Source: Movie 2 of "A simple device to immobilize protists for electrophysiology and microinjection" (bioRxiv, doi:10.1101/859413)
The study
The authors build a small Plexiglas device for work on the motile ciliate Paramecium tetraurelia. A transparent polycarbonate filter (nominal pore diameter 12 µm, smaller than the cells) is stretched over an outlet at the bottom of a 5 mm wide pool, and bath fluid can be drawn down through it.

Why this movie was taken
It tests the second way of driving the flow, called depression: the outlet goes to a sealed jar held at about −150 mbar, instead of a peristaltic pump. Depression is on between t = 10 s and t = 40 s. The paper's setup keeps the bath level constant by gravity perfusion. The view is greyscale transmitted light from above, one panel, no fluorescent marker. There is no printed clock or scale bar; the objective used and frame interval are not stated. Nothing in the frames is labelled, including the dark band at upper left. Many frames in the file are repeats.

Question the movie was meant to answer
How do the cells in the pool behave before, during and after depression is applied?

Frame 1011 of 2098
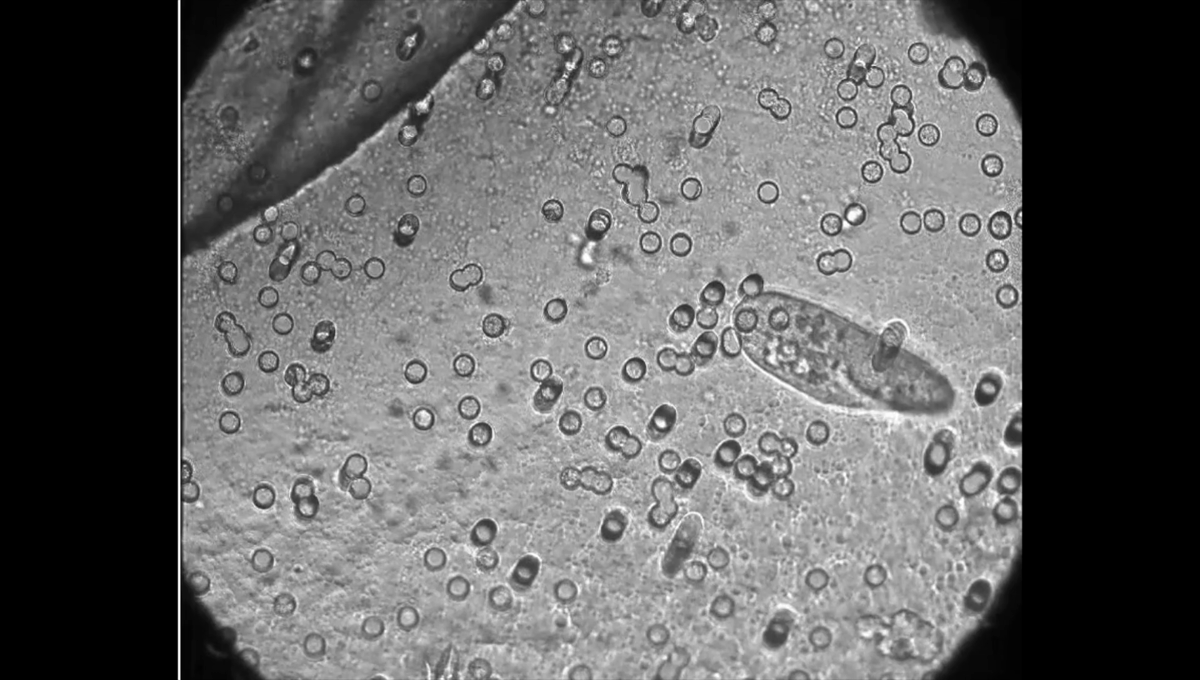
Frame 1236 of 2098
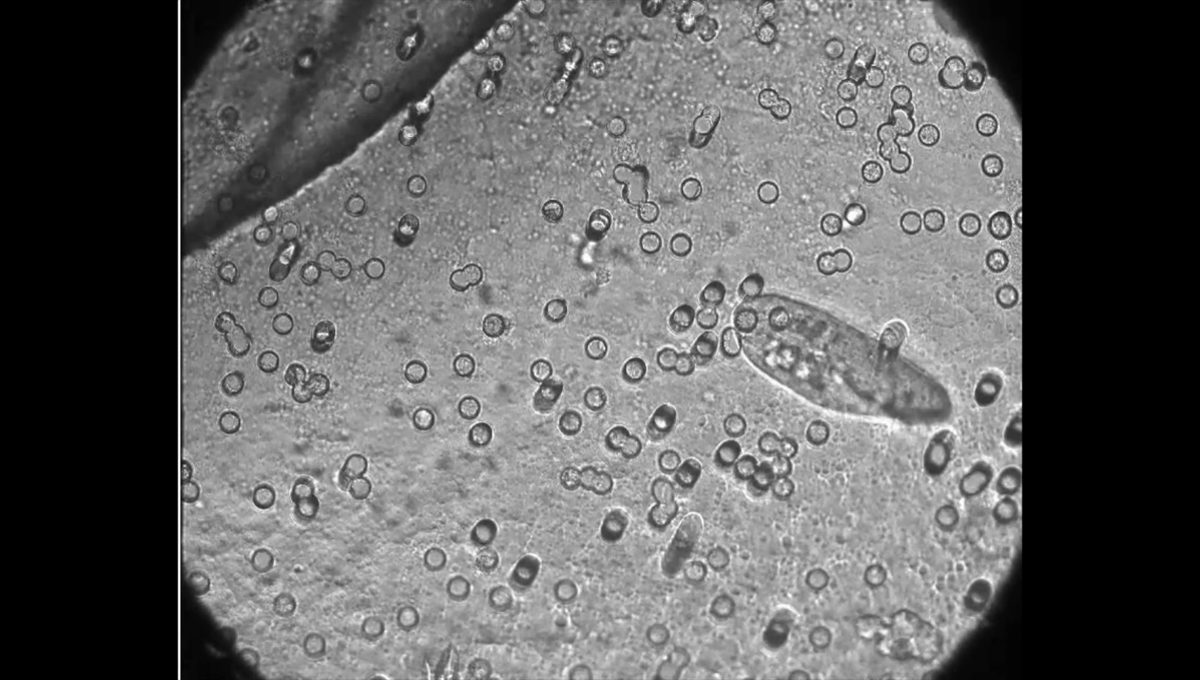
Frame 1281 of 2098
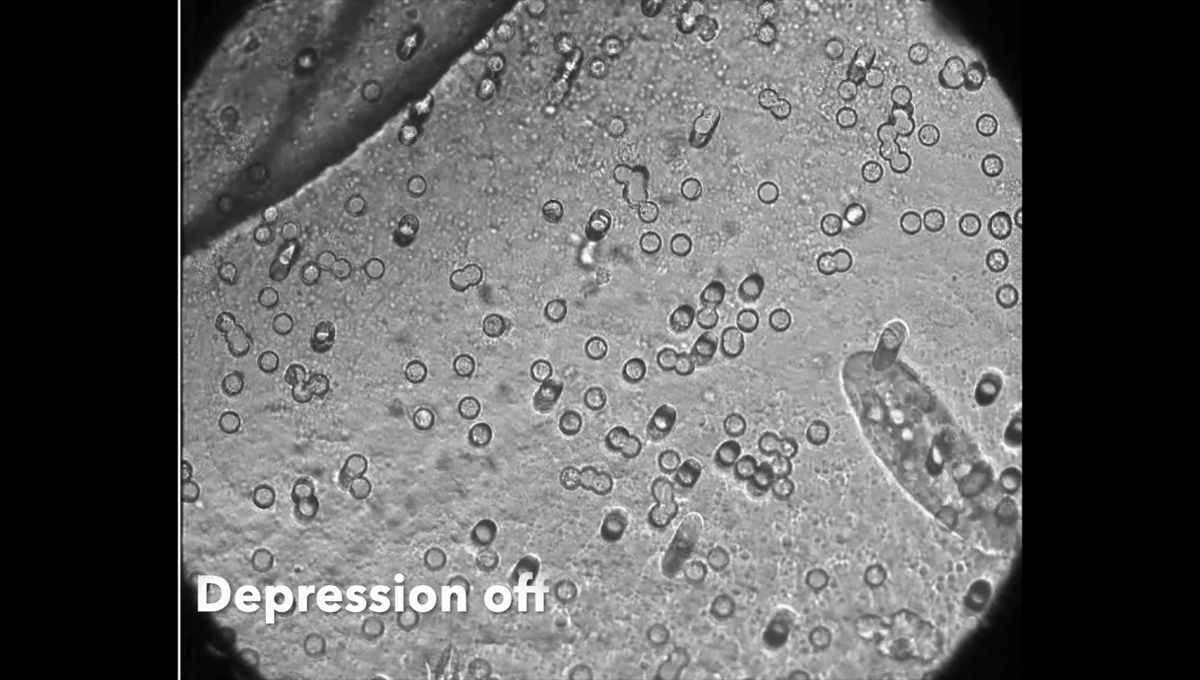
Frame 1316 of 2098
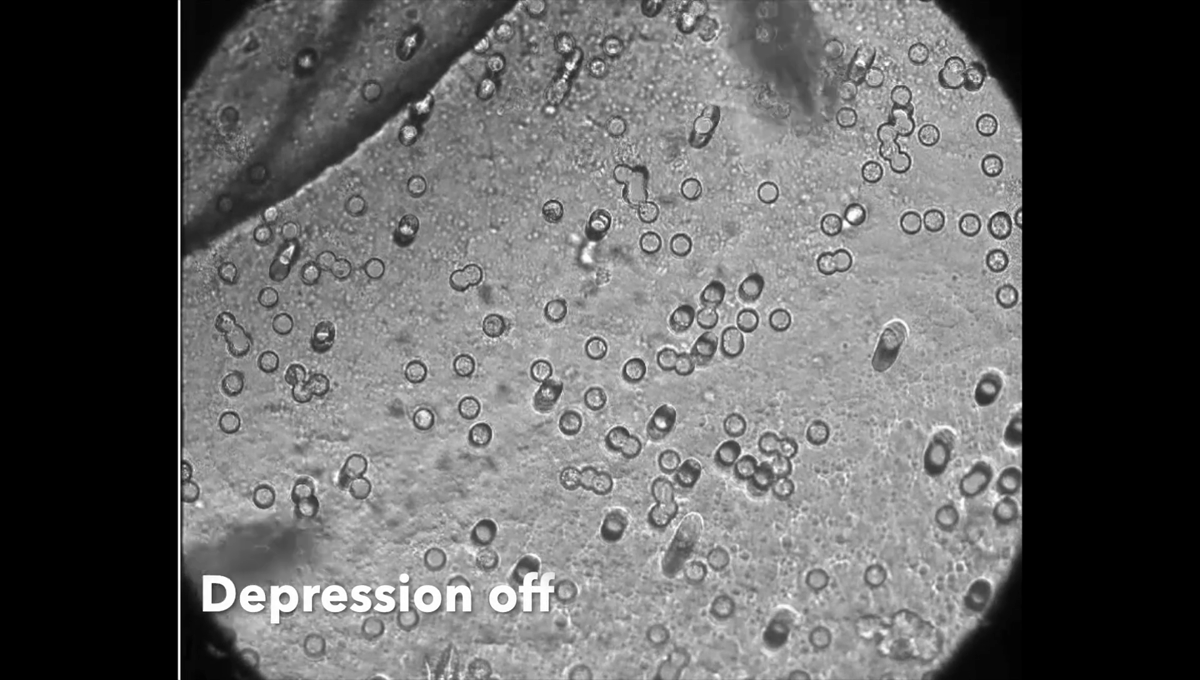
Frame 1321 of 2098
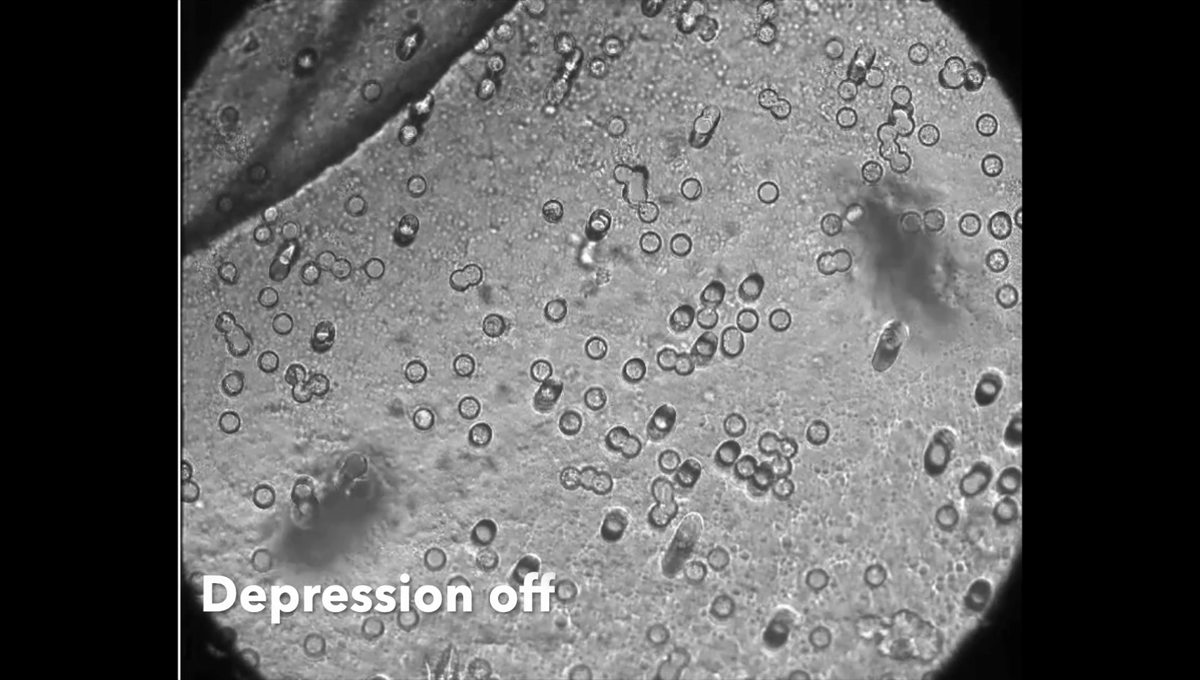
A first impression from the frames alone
A second held cell swings rhythmically, and the rhythm roughly doubles in rate just before release. Seen: a dark body part moves in and out of view every 55-60 frames with similar inclusions returning each time. The period falls below 30 frames just before the body disappears. The first captive does not move in step, which argues against pulsing suction. Inference: cilia turn a cell around its hold, and the load from suction sets the rate. At an assumed 30 frames per second the final rate is about one turn per second, in the general range of the rolling of freely swimming Paramecium. If so, turning rate would be an optical gauge of holding force. It would also mean depression leaves some cells spinning while others are nearly still, which matters for imaging or electrophysiology.

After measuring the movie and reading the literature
One Paramecium, apparently held, turned faster near release
In one movie, one Paramecium that was probably held by suction at the edge of the view turned in one direction about once every two seconds, then about once a second in the last two seconds before it vanished, near the stated time of suction-off; the cause was not tested.

The needed tests of cause cannot be run on these files: there is no pressure record, no deciliated cell, no view of the hold and no resolved cilia. What follows is one body in one movie.

A Paramecium enters the upper right corner of the filter at about frame 861 and slides out of view by about 917, leaving a dark part of a body at the field edge. That this is the same cell is inferred. The body is almost still until about 957, then repeats one sequence: bright inclusions, a dark blurred end reaching into view, withdrawal.

The rhythm is well above noise. Peaks are 64, 56, 60 and 56 frames apart, then 24 and 24. Images one and two periods apart correlate at about 0.9, against about 0.5 between, and late frames match early ones, so one body returns. A tracker free to run either way took 76 forward steps and 1 backward. 'Swing' is better read as a one-way turn.

At 30 frames/s the rate is 0.48-0.51 turns/s until about frame 1216 and 1.04-1.18 afterwards. By the legend, suction goes off at about frame 1200, so the change follows it. The on-screen caption is detected only at 1253; captions seem to lag in Movie 1, but the true off time is unrecorded. The other captive loosens slightly by 1213 and moves clearly only after 1237, so the two events are close, not simultaneous. The turning body is gone by 1285.

The simplest reading is mechanical: cilia turn a loosely held cell, the filter slows it, and release frees it. The paper says held cells keep beating and one hole can hold a cell upright. Free cells of this species spin at 1.03 +/- 0.2 turns/s (PMC9946239), close to the late rate. I put this at about 65%. The main rival is an unheld cell circling beyond the field edge. A change in ciliary beating is also possible. Pulsing suction is unlikely, since the other captive has no 60-frame cycle.

Turning was seen in 1 of 5 captives scored singly, and in 0 of 5 other movies; three of those were scored only as whole views, and a few windows in Movies 4 and 5 with moderate scores were not inspected. The same body was still for about 1.2 s under nominally unchanged suction, which speaks against rate as a simple gauge of holding force. The text, legends, Figure 1 and Supplementary Figure 1 do not report the turning, and seven searches found no match. What is new is a single example of a known ability.

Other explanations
1. Unheld cell circling in a tight loop at the field edge, about 17%. FOR: a cell glides in an arc through this corner at 861-917, and the pivot is never seen. AGAINST: still at 921-957, then returns to the same place for four turns. Not excluded.
2. Change in ciliary beating near release (mechanosensory or calcium-driven), with or without less drag, about 13%. FOR: timing fits. AGAINST: the end rate is the ordinary free rate. Not tested.
3. Pulsing suction or perfusion, about 3%. AGAINST: captive 1's lag correlation falls smoothly from 0.99 to 0.88 with no 60-frame peak. Weak ripples at about 44 frames or multiples occur elsewhere, including Movie 1 background; a different period.
4. Several cells passing, about 1%. AGAINST: same texture and phase order each turn.
5. Edited, repeated or retimed footage, about 1%. AGAINST: the rest of the field does not repeat. A change of playback speed near frame 1200 was not tested separately.

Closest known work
Nearest, opened (keyword passages): PMC9946239, which uses the same device. Same: species, held cells whose cilia beat, free spin of 1.03 +/- 0.2 cycle/s. Differs: the passages read describe no turning held cell and no rate around suction-off. What is left as new is one example: a probably held cell turning at about half the free rate, then near it around release.
PMC10206458, opened (keyword passages): contact with pillars triggers avoiding reactions; no rotation rate or hold in the passages read.
Not opened, abstracts only: PMC4541324 (bending in narrow channels), PMC4052044 (backward swimming in a dead-end capillary), PMC12517402 (single-cilium tip motion in immobilised Tetrahymena).
Seven searches of titles and abstracts in open papers found no report of rotation of a suction-held Paramecium; that is a limited search.

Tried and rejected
To-and-fro swing: rejected, one-way phase. Shared pulsation: not supported. Speed-up under steady suction: unlikely on the legend's timing, but not excluded on the caption's.
Same turning elsewhere (sliding-window recurrence): main corner 0.39-0.43 in full windows and lower (0.03-0.23) in partial or speed-changing ones; captive 1 about 0; Movie 1 upper captive at most 0.03, central captive at most 0.13 with its shape unchanged. Scores that went the other way: Movie 1 top corner 0.57 in one window, which the map shows as a passing cell; Movie 4 up to 0.21 at lag 88, a multiple of the 44-frame ripple; Movie 5 0.44 and 0.30 at lag 75, in single windows during pump switching. The Movie 4 and 5 windows were not inspected frame by frame and were scored on the whole view. Movie 3's captive correlation fell without a return. Movie 6 at most 0.05.
Withdrawn: my earlier statement that the other captive starts to tilt at the same time, because its angle fit was contaminated.

